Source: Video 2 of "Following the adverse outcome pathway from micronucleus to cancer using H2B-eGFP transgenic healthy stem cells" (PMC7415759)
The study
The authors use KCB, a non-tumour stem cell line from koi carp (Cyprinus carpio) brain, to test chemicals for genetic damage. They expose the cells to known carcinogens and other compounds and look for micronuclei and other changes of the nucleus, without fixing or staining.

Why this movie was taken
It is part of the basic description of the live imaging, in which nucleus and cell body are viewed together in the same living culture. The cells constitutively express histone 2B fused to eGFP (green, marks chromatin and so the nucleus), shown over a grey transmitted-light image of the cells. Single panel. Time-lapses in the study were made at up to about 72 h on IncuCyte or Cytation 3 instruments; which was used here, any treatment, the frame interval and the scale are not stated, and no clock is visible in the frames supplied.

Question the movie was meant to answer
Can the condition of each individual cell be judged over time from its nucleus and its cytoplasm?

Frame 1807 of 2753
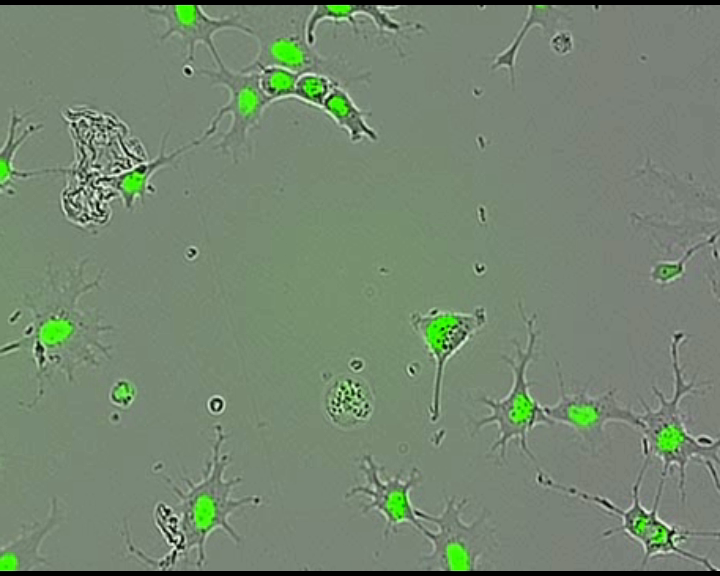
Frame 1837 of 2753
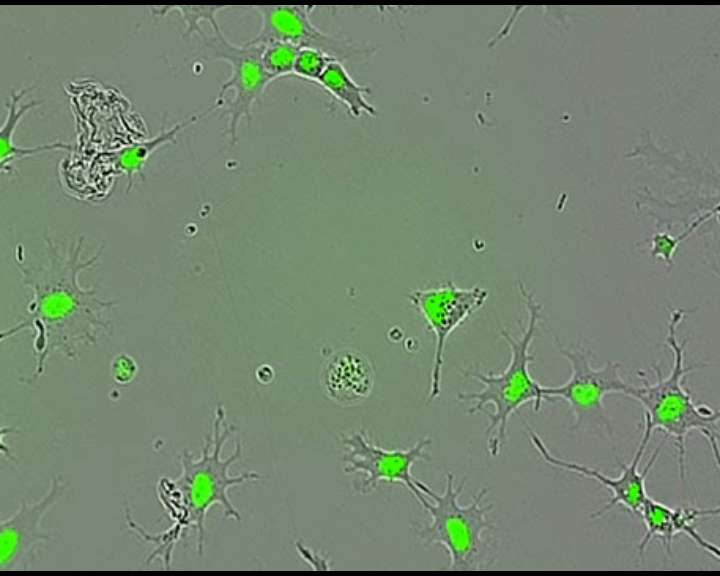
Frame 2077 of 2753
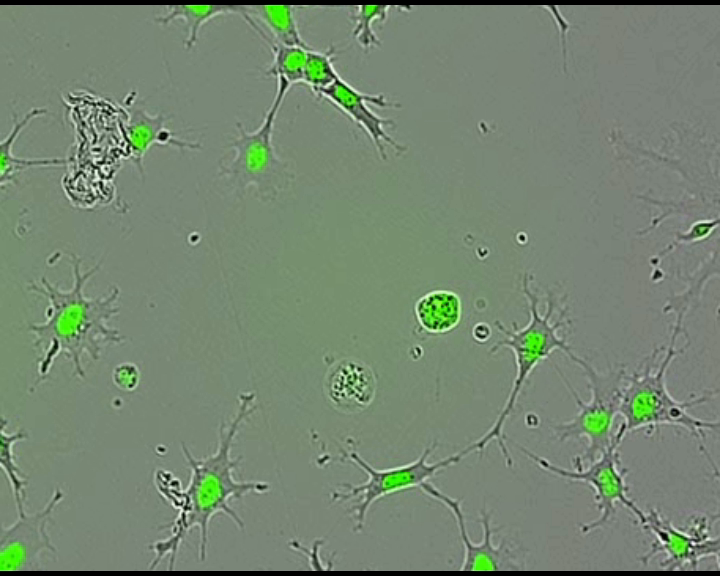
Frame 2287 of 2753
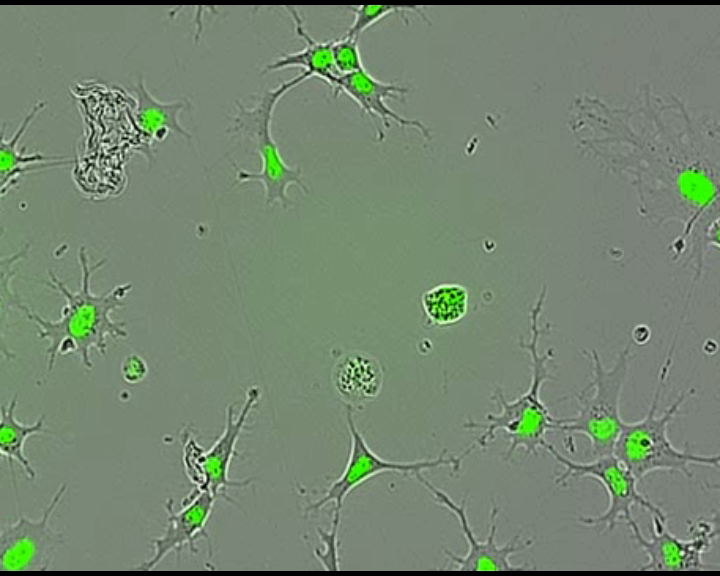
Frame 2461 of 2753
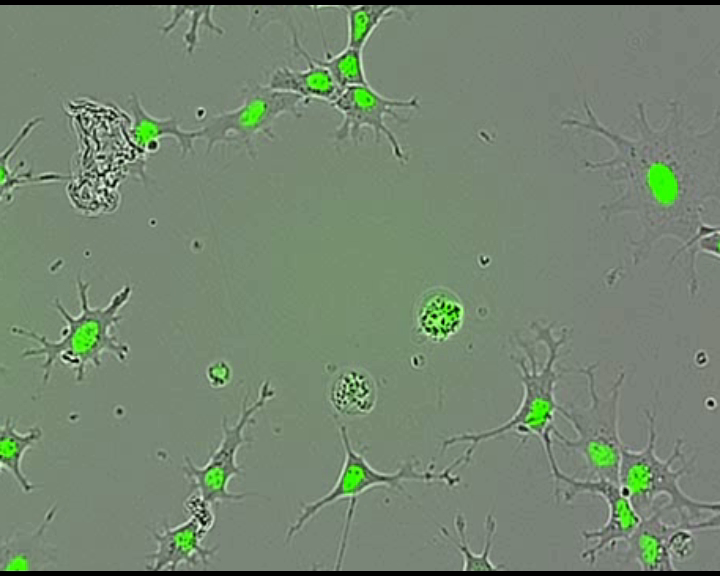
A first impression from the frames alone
A dark body appears to travel inward along one cell, cross its nucleus, and pass to the neighbouring cell. A dark, ringed body sits on the star-shaped cell's arm (1837-2077), moves to the edge of its nucleus (2120-2199) and then over it (2277-2287). It reaches the lower edge (2356), lies in the gap between the two cells (2434-2485), and is over the neighbour's nucleus by 2521-2670, as an apparent round hole in the H2B. The notes did not follow it. The order arm, nucleus, junction, neighbour suggests directed movement: either a particle carried on the surface by actin flow and handed over at the contact, or a vesicle passed between cells. Over a nucleus it looks like a chromatin hole or nuclear vacuole, so it could cause false scoring of nuclear damage.

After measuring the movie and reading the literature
A dark particle passes between two touching cells
In one pair of fish cells, a small dark particle moves along one cell's arm, passes over its nucleus, waits where the cells touch, and ends over the neighbour's nucleus; whether it is on or inside the cells is not known.

The tests that would show how this happens cannot be made on this film: there is no depth information, no membrane or death marker, no separate H2B channel, and no usable lab frame.

What is seen is real but single. A phase-dark body with a bright rim sits on the right arm of a star-shaped koi brain cell from about frame 1700. I followed it through all 202 decoded frames from 1746 to 2751, with hand-read anchors; the largest step was 7.6 px. It stays 30-42 px from the first nucleus, reaches its edge near 2166, lies over it at about 2270-2340 and comes out on the side facing the neighbour. After about 100 frames at the contact it slips over the neighbour's nucleus between 2506 and 2551 and remains there. Of five bodies I followed by eye in two movies, four came to lie over a nucleus and only this one changed cells.

It is not a nuclear vacuole, since the same object is seen off both nuclei. It can look like a hole in the overlay, but whether chromatin is displaced under it cannot be told. The masking control was mixed: debris-raft wrinkles darken the green only slightly, and the rod control showed none but was probably mis-boxed. The body's dark area also looks smaller over the nuclei, which may be an overlay effect. Micronucleus counts, which look for bright bodies, should be little affected (inference).

The proposed cause is not established. The two nuclei approach from 91 to 28 px during the sequence, so cell shape change and contact could account for much of the path. The estimated inward speed, about 4 µm/h if the film spans 72 h, is some forty-fold below bead transport by lamellipodial actin. The change from spindle to round suits a deformable fragment, enclosed or not, or a tilting disc. Surface-held debris is my preferred account; passage of an engulfed fragment remains possible.

I found no mention in the text passages, Figs 1 and 2 or the supplement text read; the supplement's images were not viewed. The nearest result is lateral passing of dying-cell cargo between Müller glia in zebrafish retina. This is one small example of a known kind of event, useful mainly as a caution about overlays. A z-stack with a membrane dye would decide inside from outside.

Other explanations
1. Engulfed fragment passed from cell to cell, 0.2-0.25. For: it rounds as it enters the cell body, stays with the first cell for about 750 frames and pauses about 100 frames at the contact. Against: it passes over the middle of both nuclei, and nothing shows it inside.
2. Debris lying loosely on top while cells crawl beneath, about 0.2. For: both nuclei move and approach each other, and lab-frame motion could not be measured (stage jitter up to 21 px per step; fiducial match median 0.33). Against: it stays with one cell and then the other, while floating particles come and go by eye (not measured).
3. True nuclear vacuole, under 0.03: the same object is seen off both nuclei and moves between them. An indentation of chromatin beneath it is not excluded. The control for simple masking by the overlay was mixed: raft wrinkles over a nucleus darken only 2.3% of pixels below 120 (1st percentile 110), the rod control gave none (1st percentile 176; its box probably cut the nucleus), and a nucleus without a body gave none. The body is darker (17-25).
4. Two bodies exchanged at the junction, about 0.05: maximum step 7.6 px per 5 frames, but four of every five frames were not decoded and the track used hand anchors.

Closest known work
Nearest opened paper: PMC10820749 (passages). In larval zebrafish retina Müller glia hand dying-cell cargo to microglia and apparently pass it to neighbouring Müller cells. Same: fish, neural tissue, cargo passing between like cells in live imaging. Differs: in vivo with labelled cargo and membranes. What is left as new is one unlabelled event between koi brain cells in culture, with cargo identity and uptake unknown.
PMC5299216 (passages opened): coated beads on Swiss 3T3 lamellipodia move inward at about 46 nm/s with actin; much faster, no transfer.
PMC6746390 (abstract only): conidia transferred from neutrophils to macrophages in zebrafish.
PMC5712531 (abstract only): review of corpse clearance by non-professional phagocytes.

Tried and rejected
Three automatic trackers jumped to nuclear texture or nearby debris and were discarded; the anchored track was checked by eye. Lab-frame displacement was rejected for a poor fiducial match. The H2B and transmitted channels could not be separated. The rod-over-nucleus control gave no darkening, but its box probably cut the nucleus, so it counts neither way. Frame interval and scale are not given, so speed is an estimate. Literature was searched with a few word queries, not exhaustively.

